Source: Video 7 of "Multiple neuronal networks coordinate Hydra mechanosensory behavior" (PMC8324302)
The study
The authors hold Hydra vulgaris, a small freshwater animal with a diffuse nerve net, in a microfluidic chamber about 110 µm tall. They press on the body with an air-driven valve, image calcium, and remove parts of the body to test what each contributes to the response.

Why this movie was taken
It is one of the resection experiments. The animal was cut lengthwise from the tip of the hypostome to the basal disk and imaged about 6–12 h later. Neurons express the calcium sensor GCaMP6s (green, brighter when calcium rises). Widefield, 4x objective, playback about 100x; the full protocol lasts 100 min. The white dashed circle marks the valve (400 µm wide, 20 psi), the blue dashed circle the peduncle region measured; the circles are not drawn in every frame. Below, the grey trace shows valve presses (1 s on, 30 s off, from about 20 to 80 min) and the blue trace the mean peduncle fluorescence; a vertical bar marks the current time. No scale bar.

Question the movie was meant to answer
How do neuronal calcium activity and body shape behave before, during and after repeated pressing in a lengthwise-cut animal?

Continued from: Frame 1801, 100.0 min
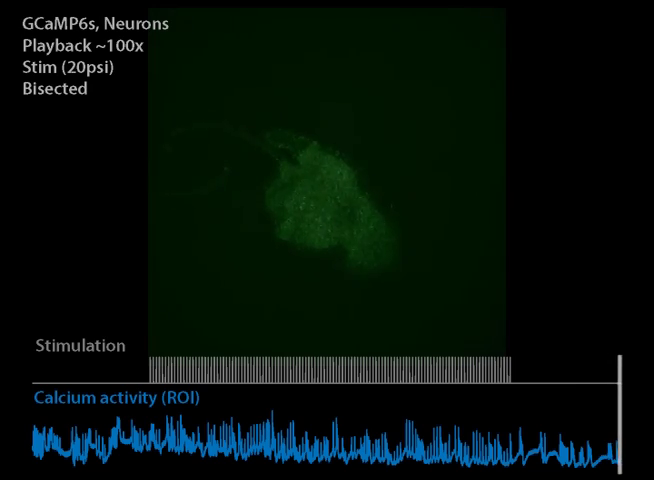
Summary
The lengthwise-cut Hydra keeps a working nerve net coupled to muscle, and local touch still drives it. Contraction-burst neurons, concentrated in the peduncle, fire together in pulses that probably shorten the ectodermal muscle; when firing pauses, the body relaxes. Before pressing, GCaMP6s flashes are frequent and spontaneous (for example 0.8, 3.3, 8.0, 9.6, 13.6–14.9, 17.8 and 19.1 min). The column elongates by 6.6 min and is short again by 7.1 min as firing resumes, so its rounded shape is at least partly active contraction. During pressing (about 20–81 min) flashes take on the press rhythm of about 31 s: 30 of 35 frames within about 4 s after a press are lit, against about a quarter of the others. Most failures fall in quiet, elongated lulls (22.2, 61.8 and 63.3 min). Spontaneous pulses continue in between, as at 23.1 min. After pressing, bouts at about 83, 87 and 90–95 min are separated by quiet and elongation, and a new bout starts at 98.4 min.

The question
The movie largely answers it for this animal. Before pressing, peduncle activity is already bursting, with 40–45% of frames lit, and shape cycles with it. During pressing, total firing does not rise (about 35% of frames), but its timing does change: pulses follow presses within seconds, at 49.8, 51.3 and 52.9 min even while the valve is visibly pressing. The column often shortens by up to a tenth after a pulse and relaxes again, so neither calcium nor contraction stays high. Afterwards firing is sparser (about 23% of frames), loses the press rhythm, and elongation is long and clear. In the study's companion movies, an unpressed cut animal shows no comparable locking, yet its firing also declines over 100 min. The locking therefore points to touch, whereas the late decline need not. A pressed, uncut animal also fires more after presses (roughly 60% of frames against 30%), so the cut does not abolish the response; one animal each cannot show whether it changes its strength. Whether the signal reaches the peduncle through neurons or epithelium is not shown: nerve-free Hydra still contract when pinched (PMC3882753).

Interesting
1. Peduncle flashes repeatedly fill only one side (25.8, 64.9, 71.1, 79.6, 83.3 and 90.4 min). The cut may have left an asymmetric contraction-burst group. Moderately sure of the pattern, less of the cause, since focus could hide cells. Confocal imaging with neuron counts, repeated as the animal regenerates, would test it.

2. Touch seems to fail mainly when the animal is quiet and elongated. A state-dependent excitability of the net would explain this, and would let the intrinsic rhythm gate reflexes. Fairly unsure, because it rests on a handful of frames. Full-rate imaging with presses triggered on body length would decide.

3. Tentacles often shorten just after a peduncle flash (56.2 to 56.4, 71.1 to 71.3 and 77.3 to 77.6 min) and stay short after it ends, but remain long through the flashes at 39.6 and 40.4 min. A lag explains the first pattern; separate recruitment is likelier for the second, as tentacles carry their own neuron subset (PMC8144215). Imaging both regions at full rate would separate these.

4. Peduncle fluorescence rises smoothly during elongation near 85 and 97 min without a flash. Tissue fills more of the measured region while getting no brighter, so movement explains most of it. A calcium-insensitive reference would confirm this.

